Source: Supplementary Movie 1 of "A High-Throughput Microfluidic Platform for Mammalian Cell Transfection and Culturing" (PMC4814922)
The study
The authors build a microfluidic chip with 280 small culture chambers, each placed over a printed spot of lipid-DNA mixture. Cells (HEK 293T, a human line) loaded into a chamber take up the DNA there (reverse transfection). They use the chip to deliver several plasmids together and to test a synthetic two-component signalling circuit.

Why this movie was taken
It follows one chamber given four plasmids: tdTomato (296 ng), the histidine kinase DcuS (59 ng), the regulator DcuR (444 ng) and the circuit's AmCyan reporter plasmid (665 ng). Only tdTomato fluorescence is shown (red); it is the transfection control, not the circuit's output. AmCyan and brightfield of the same chamber are in separate movies. Single panel, 20x objective, about one image per hour from 6 to 53 h after transfection; some frames in the file are repeats. Chambers are 500 µm across; no scale bar or clock is visible.

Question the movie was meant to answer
How does tdTomato fluorescence in the cells of one chamber behave over time after transfection?

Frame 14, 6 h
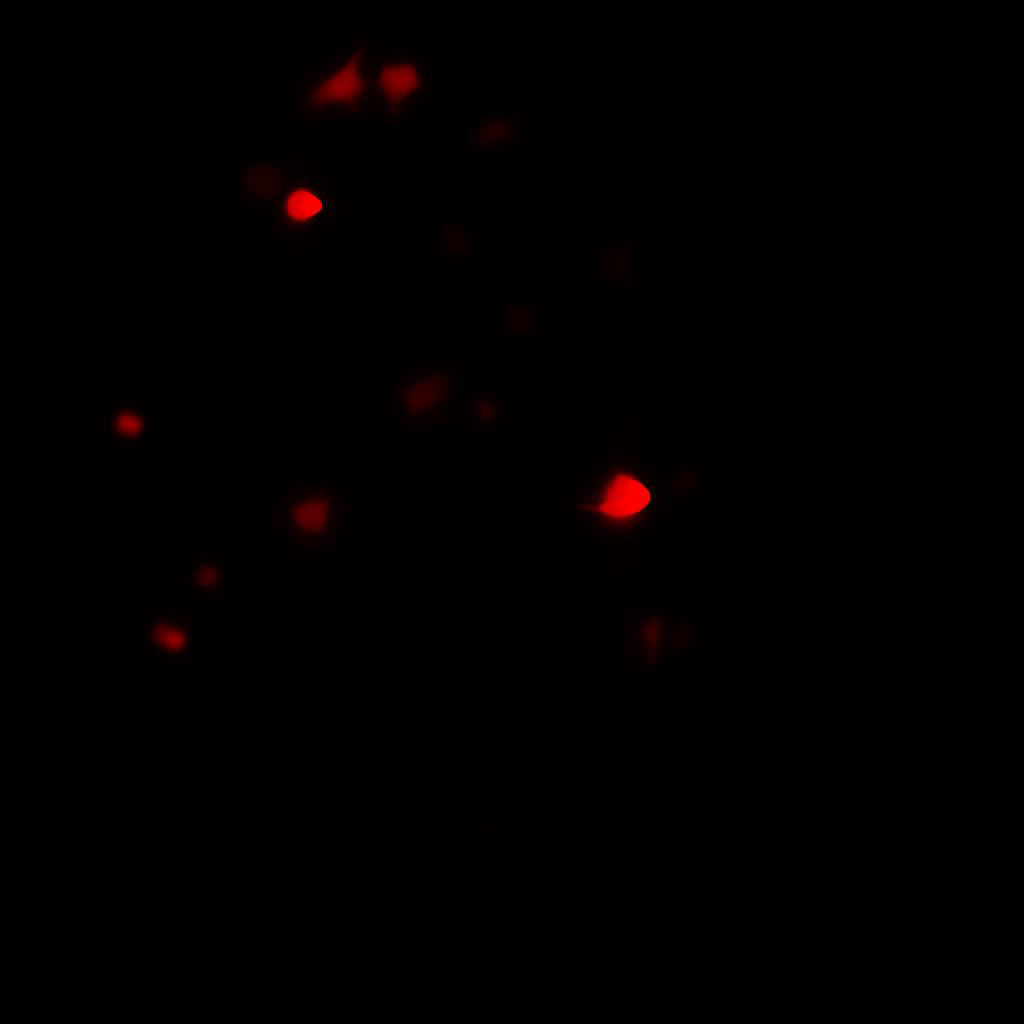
HEK 293T cells have settled on a printed spot of lipid-DNA complexes, which they take up mainly by endocytosis. A small share of the plasmid escapes the endosomes and reaches the nucleus; in HeLa and U2OS cells lipid-delivered plasmid was expressed only after a mitosis, 2-5 h after chromosome segregation [PMC8776997]. The translated tdTomato must then fold and mature before it glows. The same cells may also receive DcuS and DcuR, a bacterial kinase-regulator pair, plus the AmCyan reporter, but this channel shows only that tdTomato DNA was delivered and expressed, not whether the circuit works.

Expression did not begin here. Thirteen earlier images, all different, take the chamber from one barely visible cell through about 8 and then 13 cells, so cells switch on one after another. Imaged about hourly from 6 h, this moment is probably near 20 h rather than the labelled 6 h, and the labels catch up only toward the end; times in these notes follow the labels.

Roughly 17 cells are now detectable and already very uneven: two are clipped, several are intermediate, others barely exceed background. Differences in plasmid dose and in the time of nuclear entry probably explain this spread. tdTomato fills whole cell bodies, as expected for a soluble protein; some cells are tapered and attached, others compact and round. Cells without tdTomato are invisible here, but the brightfield companion shows many attached cells in the dark regions, so only a minority glow.

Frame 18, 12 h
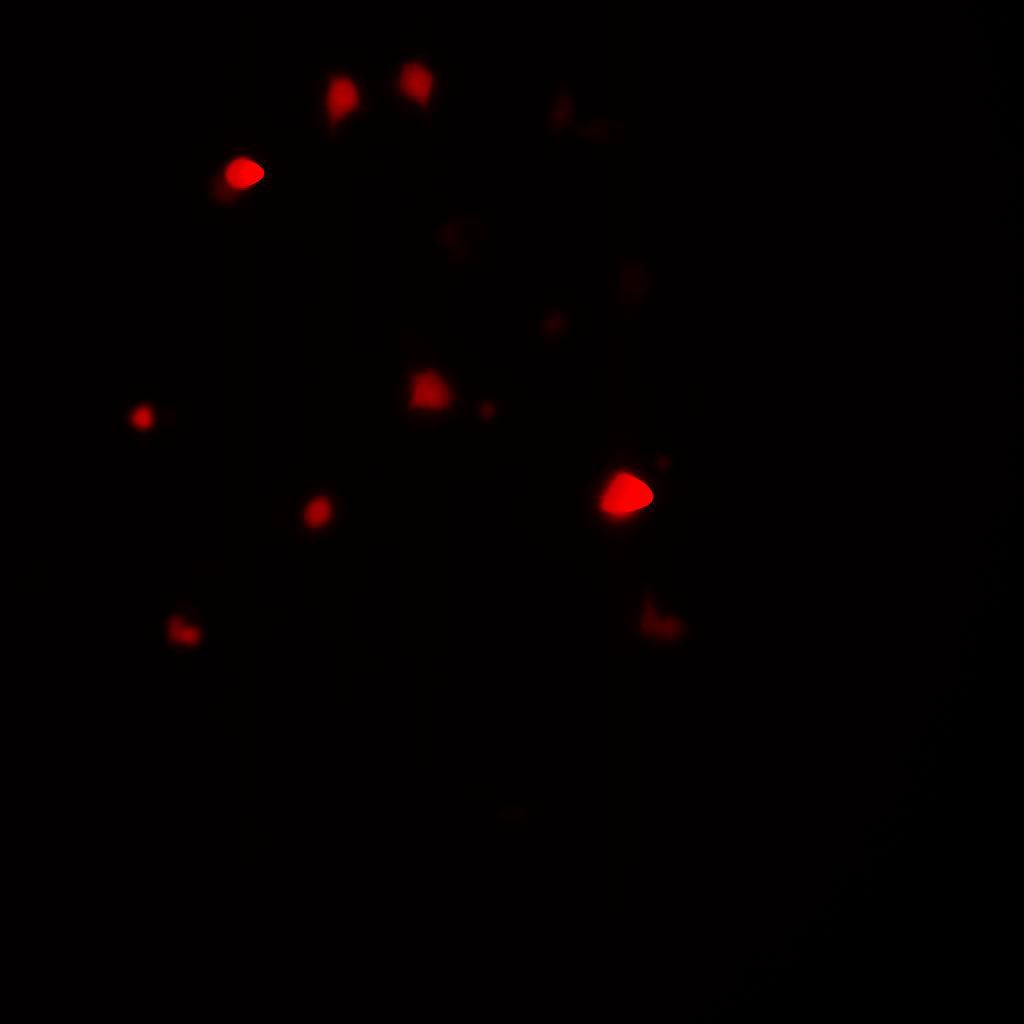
The cells already expressing tdTomato are mostly accumulating more of it, with little recruitment of new ones. The central spread cell brightens at each step from 6 to 12 h (probably about 20 to 24 h after transfection), and its total signal rises about fourfold, so synthesis and maturation there outpace dilution and loss, probably from plasmid that is still being transcribed. Several faint cells barely rise, suggesting few active plasmid copies, and only one very faint new cell appears in the previously dark region. The two brightest cells remain clipped, so any further gain in them is hidden.

The cells are also alive and moving. One of the brightest migrates outward until it abuts a dim neighbour, and others extend or retract their edges. The cell to the lower left of the centre rounds up and looks brighter by 12 h, but its total signal gains less than a fifth while its outline shrinks, so most of that change is thicker shape rather than new protein. A dim cell visible through 10 h is gone at 12 h, perhaps by detachment, lysis or moving against its brighter neighbour, which is two-lobed. No clear division is visible.

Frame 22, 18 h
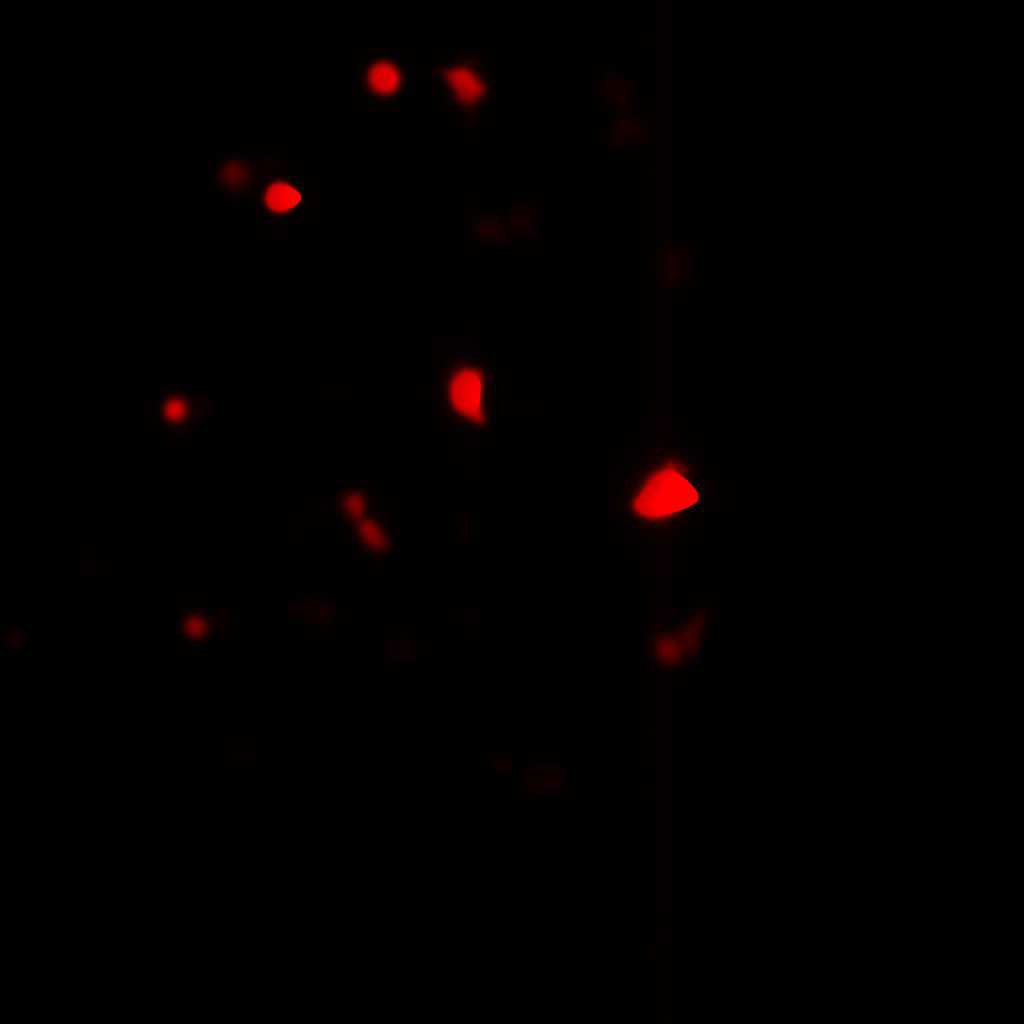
The expressing cells now divide as well as accumulate protein. The cell to the lower left of centre stays round at 13 h, is elongated by 15-16 h and forms two adjoining bodies by 18 h (probably about 28 h after transfection), each dimmer than the parent at its brightest. This probably is a division, so its rounding at 12 h may have been preparation for mitosis. Their combined tdTomato is about a quarter higher than the parent's at 12 h, so partition and flattening, not loss, explain the dimming.

The central cell rounds at 13 h but respreads without visibly splitting. Its total signal nearly doubles from 12 to 18 h, so new tdTomato, not just thickness, explains its gain. The brightest cell's saturated area about doubles and the faint detector streak through it strengthens, consistent with further accumulation, though its sharp outer edge may be a saturation artefact.

Several very faint cells emerge in the lower half, probably late or low-dose expressers. Others are lost: the two-lobed cell at the lower left drops one lobe at 13 h and half its tdTomato with it, leaving one small round body, and two dim cells near the centre disappear, one by 13 h and one by 18 h. Detachment or death is probable in each. The whole field shifts between 15 and 16 h, so shared displacement is not migration.

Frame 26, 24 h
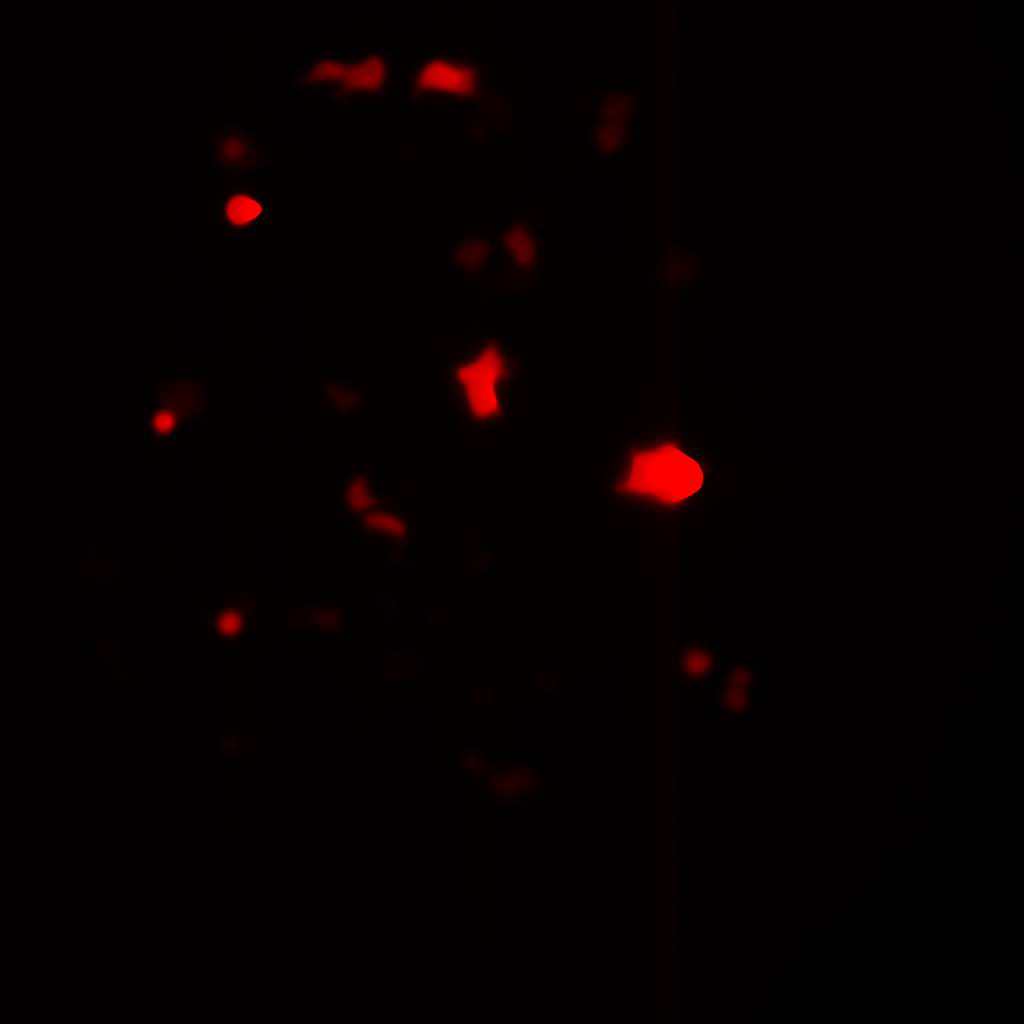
Recruitment and accumulation now run together: low expressers that hardly changed before are filling with tdTomato, and the chamber's total signal rises about 40% from 18 to 24 h (probably about 28 to 32 h after transfection). The dim pairs above the centre and near the upper right brighten mainly between 22 and 24 h, and a faint cell left of the centre emerges gradually from 19 h. A broad, dim neighbour also appears beside the compact cell at the left. Earlier faintness therefore partly reflected delay, not only few active plasmid copies; later nuclear entry or slow build-up could explain it.

The two bodies formed by 18 h separate and change shape independently, strengthening the case for division. The round cell at the top spreads from 21 h into a dimmer, two-lobed form by 24 h with its total tdTomato unchanged, so it has flattened or begun to divide rather than lost protein. At the lower right a dim cell parts from its brighter round neighbour and by 24 h is itself two-lobed, possibly dividing.

The central and brightest cells send out new protrusions, so heavy expression has not stopped them spreading. Two small cells at the left and lower left stay round for hours, too long for ordinary mitosis, probably reflecting weak attachment or stress.

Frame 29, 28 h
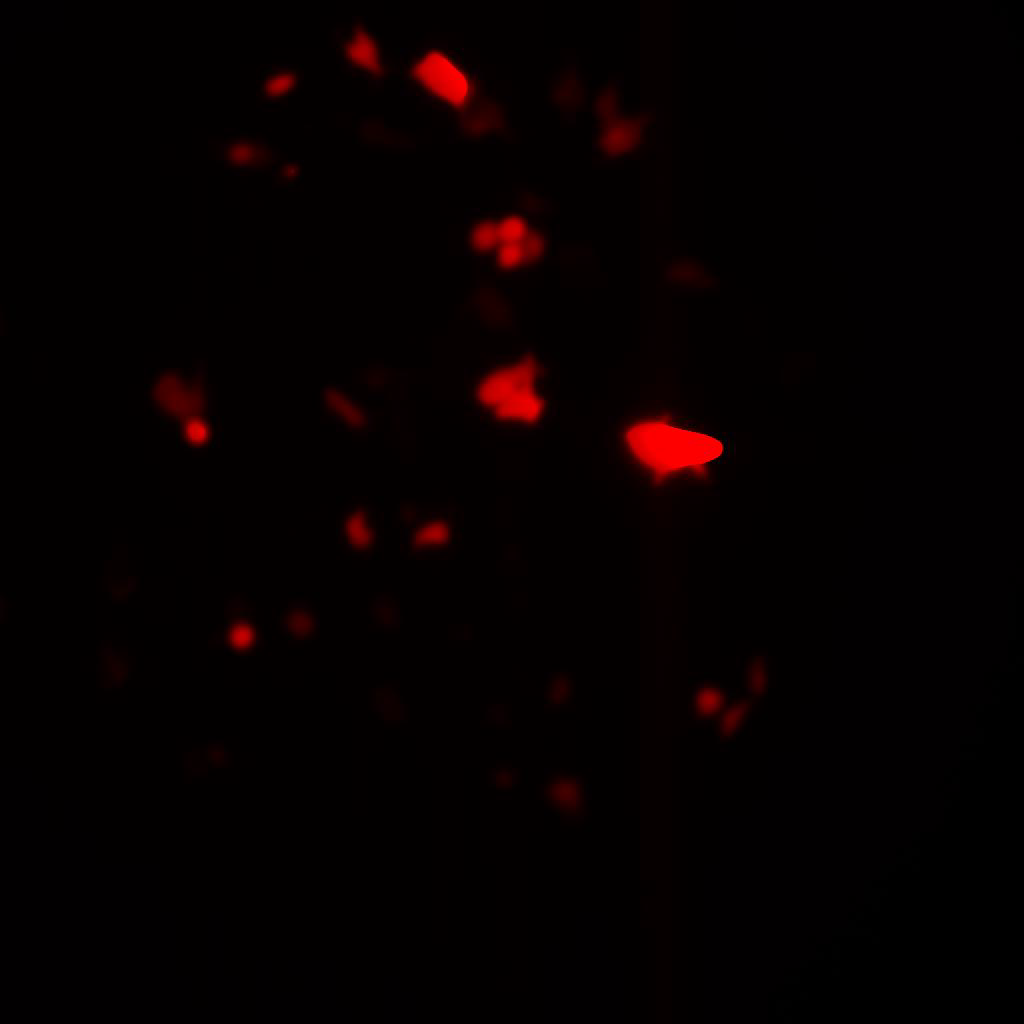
Division now clearly accompanies accumulation. The two-lobed cell at the top separates by 25 h, and its products move apart by 28 h (probably about 35 h after transfection), settling the earlier uncertainty in favour of division. The lower-right two-lobed cell also resolves into two dim bodies beside its brighter neighbour. Daughters inherit tdTomato and any plasmid carried along, so labelled cells can increase without new DNA uptake.

The pair above the centre brightens through 27 h, then becomes a cluster of four compact bodies by 28 h. Two match in brightness and probably come from the brighter cell dividing; the others may be its rounded partner and a dim neighbour already visible at 27 h. The central cell rounds, then develops a cleft at 28 h, possibly an early split.

The intensely bright compact cell at the upper left vanishes between 25 and 27 h. In the brightfield companion it is a rounded, refractile body resting over a flat cell layer until 25 h and is then gone, which favours a dying or loosely held cell detaching over lysis in place. Its dim neighbour remains, and a new compact speck beside it may be a fragment. Meanwhile, low expressers brighten, including the broad cell at the left, though a shared rise at 28 h may partly reflect focus.

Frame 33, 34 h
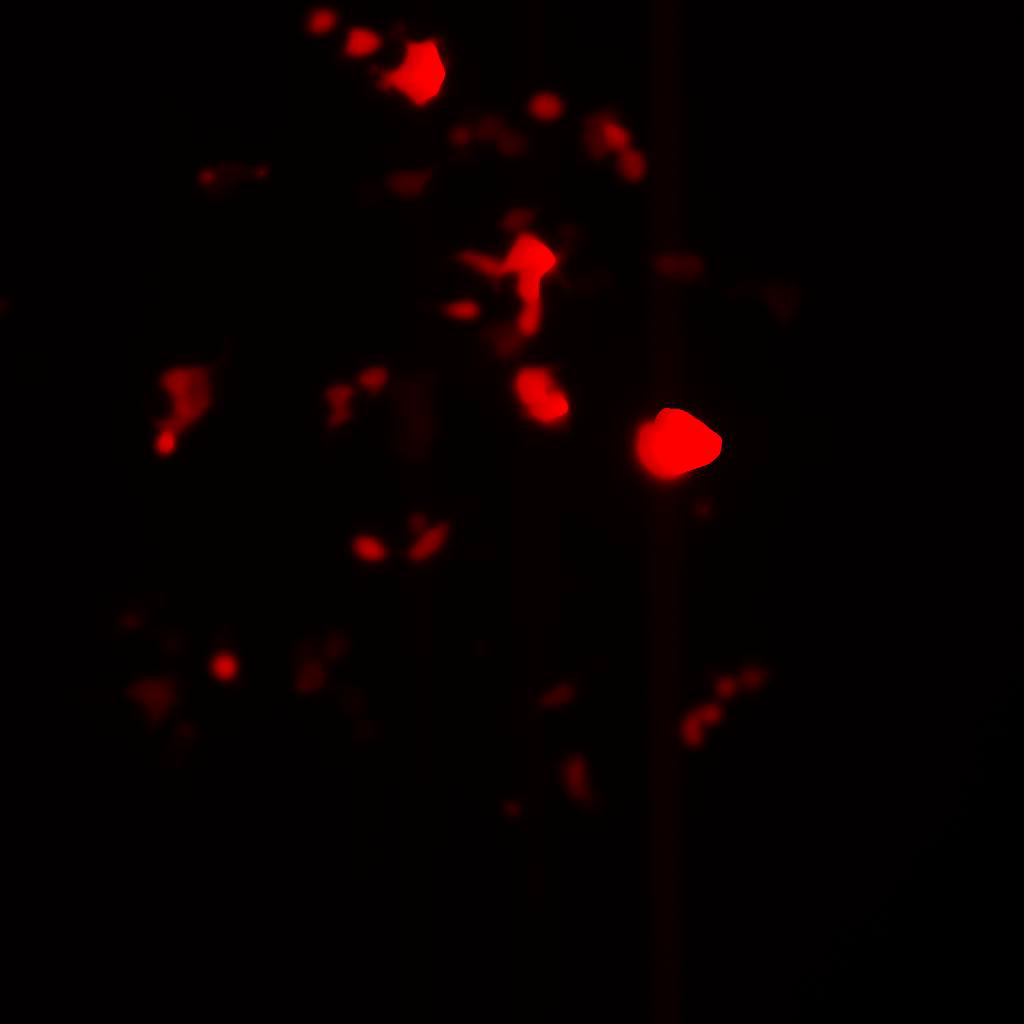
The transfected cells are redistributing after division while tdTomato keeps accumulating in many of them (labelled 28 to 34 h, probably about 35 to 39 h). The compact cluster above the centre loosens from 30 h. Its brightest member respreads and intensifies, and its neighbours move apart or stretch into arms touching it, as expected when daughters readhere. The early split in the central cell is now better supported: its cleft gives way to a crescent at 30 h and two adjoining lobes from 31 h, though they have not separated by 34 h. At the lower right the bright round cell of the trio is replaced by two smaller bodies at 32 h, probably its division, and four bodies are distinct by 34 h.

Low expressers continue to fill. The broad cell at the left brightens at every step; at 31 h it is briefly two compact bodies that then respread, possibly a division. A spread cell at the lower left and one near the upper right also gain, and the latter becomes compact, so thickness may contribute. The brightest cell retracts its protrusions by 30 h and stays compact without visibly dividing; clipping hides its protein level. At the upper left the dim cell flattens into a band between its own compact bright core and the nearby speck. Its signal drops by about a third at 30 h and then holds, so it has spread or lost some contents but is still there.

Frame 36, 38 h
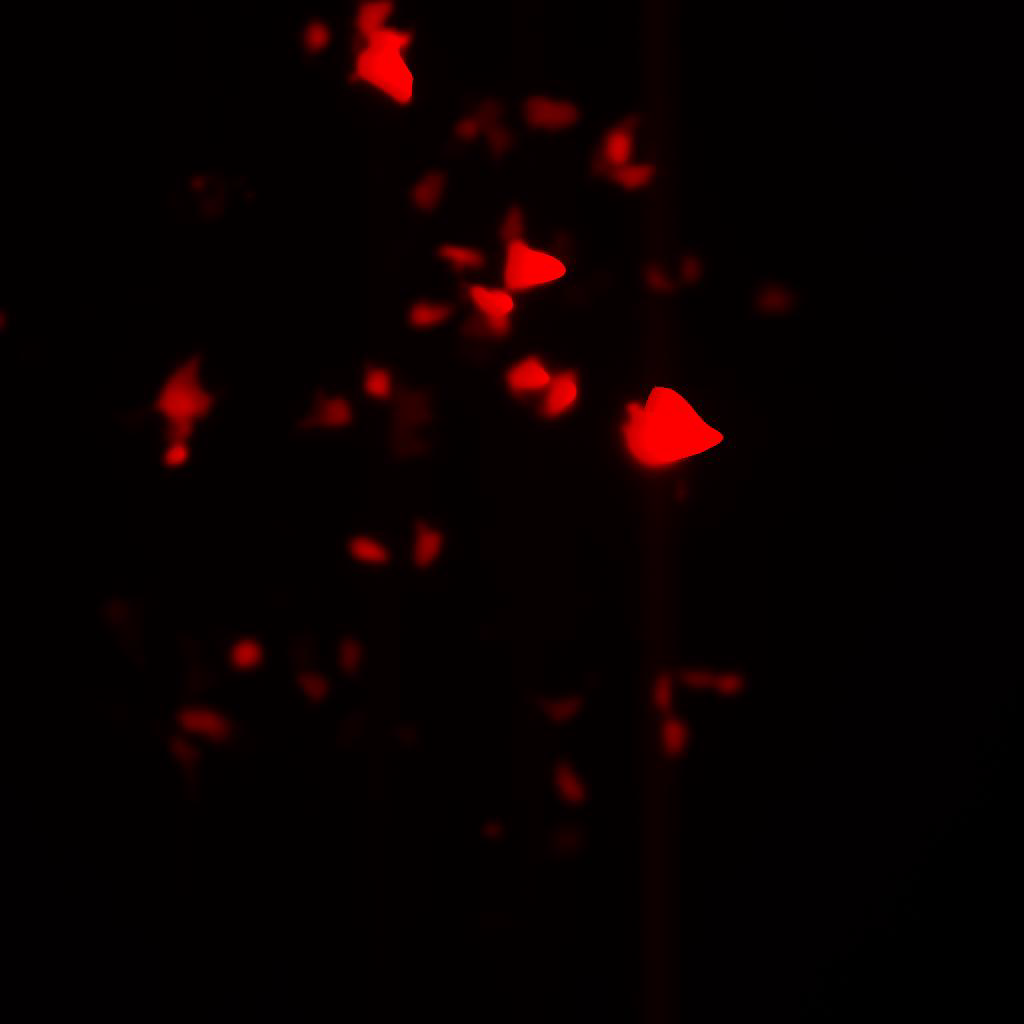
Division is now spreading tdTomato through a growing set of daughters, while synthesis continues in many cells (labelled 34 to 38 h, probably about 39 to 43 h). The central cell's two lobes draw apart by 35 h and show a clear gap at 37 h, confirming the earlier suspected split. The round cell near the upper right of the cluster becomes two bodies at 37 h, then a broader, dimmer, unresolved pair at 38 h, consistent with mitosis and respreading. A dim elongated cell farther right also resolves into two, so low expressers are probably dividing too.

The lower arm of the bright cluster cell pinches to a round body by 35 h and separates as a spread cell by 38 h, so it was probably a neighbour rather than a protrusion. The brightest cell, compact earlier, extends and retracts processes again. Low expressers at the far right and lower left brighten, although compaction may contribute. At the upper left the dim cell's compact core fades and the nearby speck breaks into fainter ones, yet a broad, dim cell body remains. The loss is therefore mainly of the compact material, perhaps cell debris being degraded, rather than lysis of the whole cell.

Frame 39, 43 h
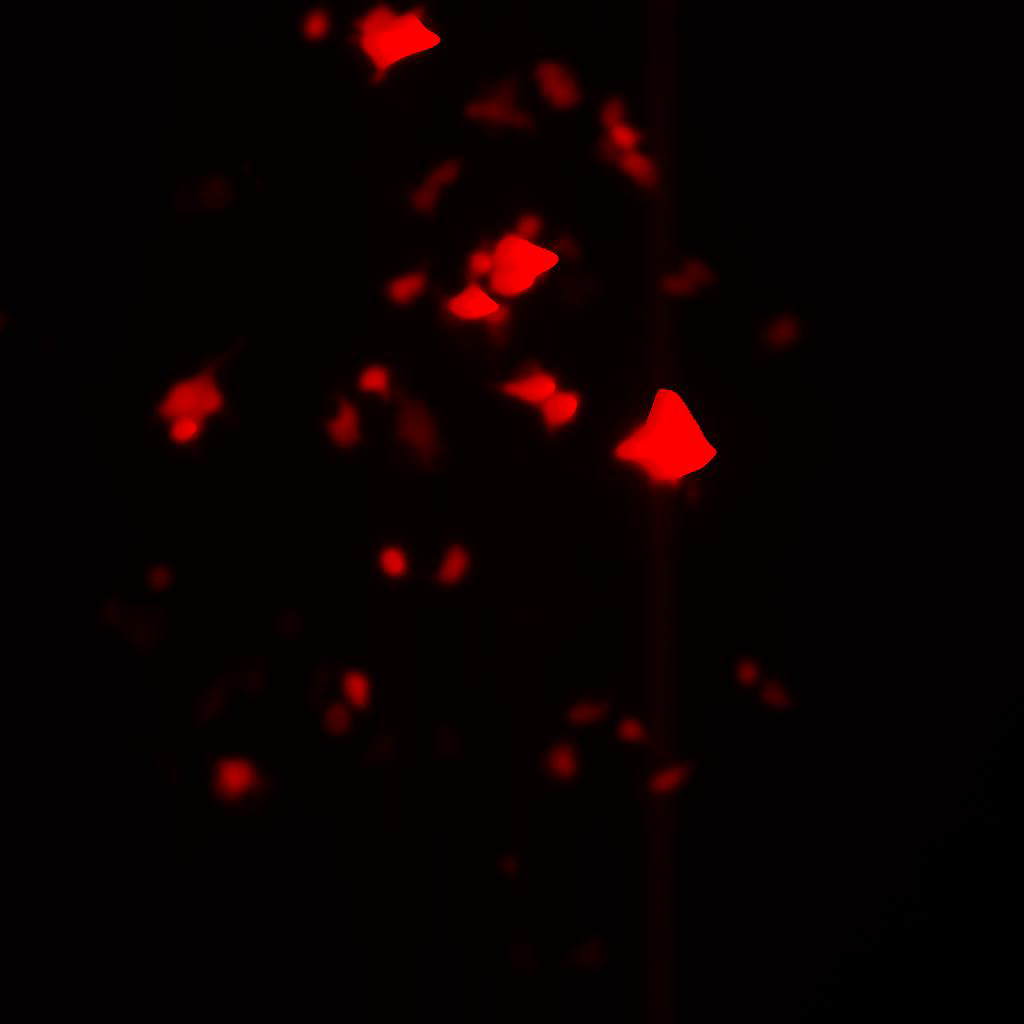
The population is now mainly redistributing after division, while tdTomato keeps accumulating in individual low expressers. In the lower-right group, the tall pair separates by 41 h and its members move apart, while the neighbouring pair migrates farther out, so these are independent, motile cells. The central sisters look joined at 41 h but are again distinct at 43 h, consistent with renewed contact rather than failed division. The upper cell of the dim pair left of this group brightens, probably by slow accumulation. A cell at the left edge comes in and out of view, so its changing brightness there says nothing about synthesis.

In the cluster above the centre, a stretched neighbour moves in and rounds against the brightest cell. That cell shows a second lobe at 43 h, either an early division or an overlapping cell, since clipping obscures the boundary. At the lower left, the spread cell becomes compact and brighter between 41 and 43 h, perhaps entering mitosis, though thickness explains some of the gain. The small cell nearby that had stayed round for many hours vanishes between 40 and 41 h, probably by detachment or lysis. In the same step a round body about a third as bright appears abruptly nearer the chamber wall; it may be the same cell dislodged, or another loose cell drifting in, but not a slow new expresser.

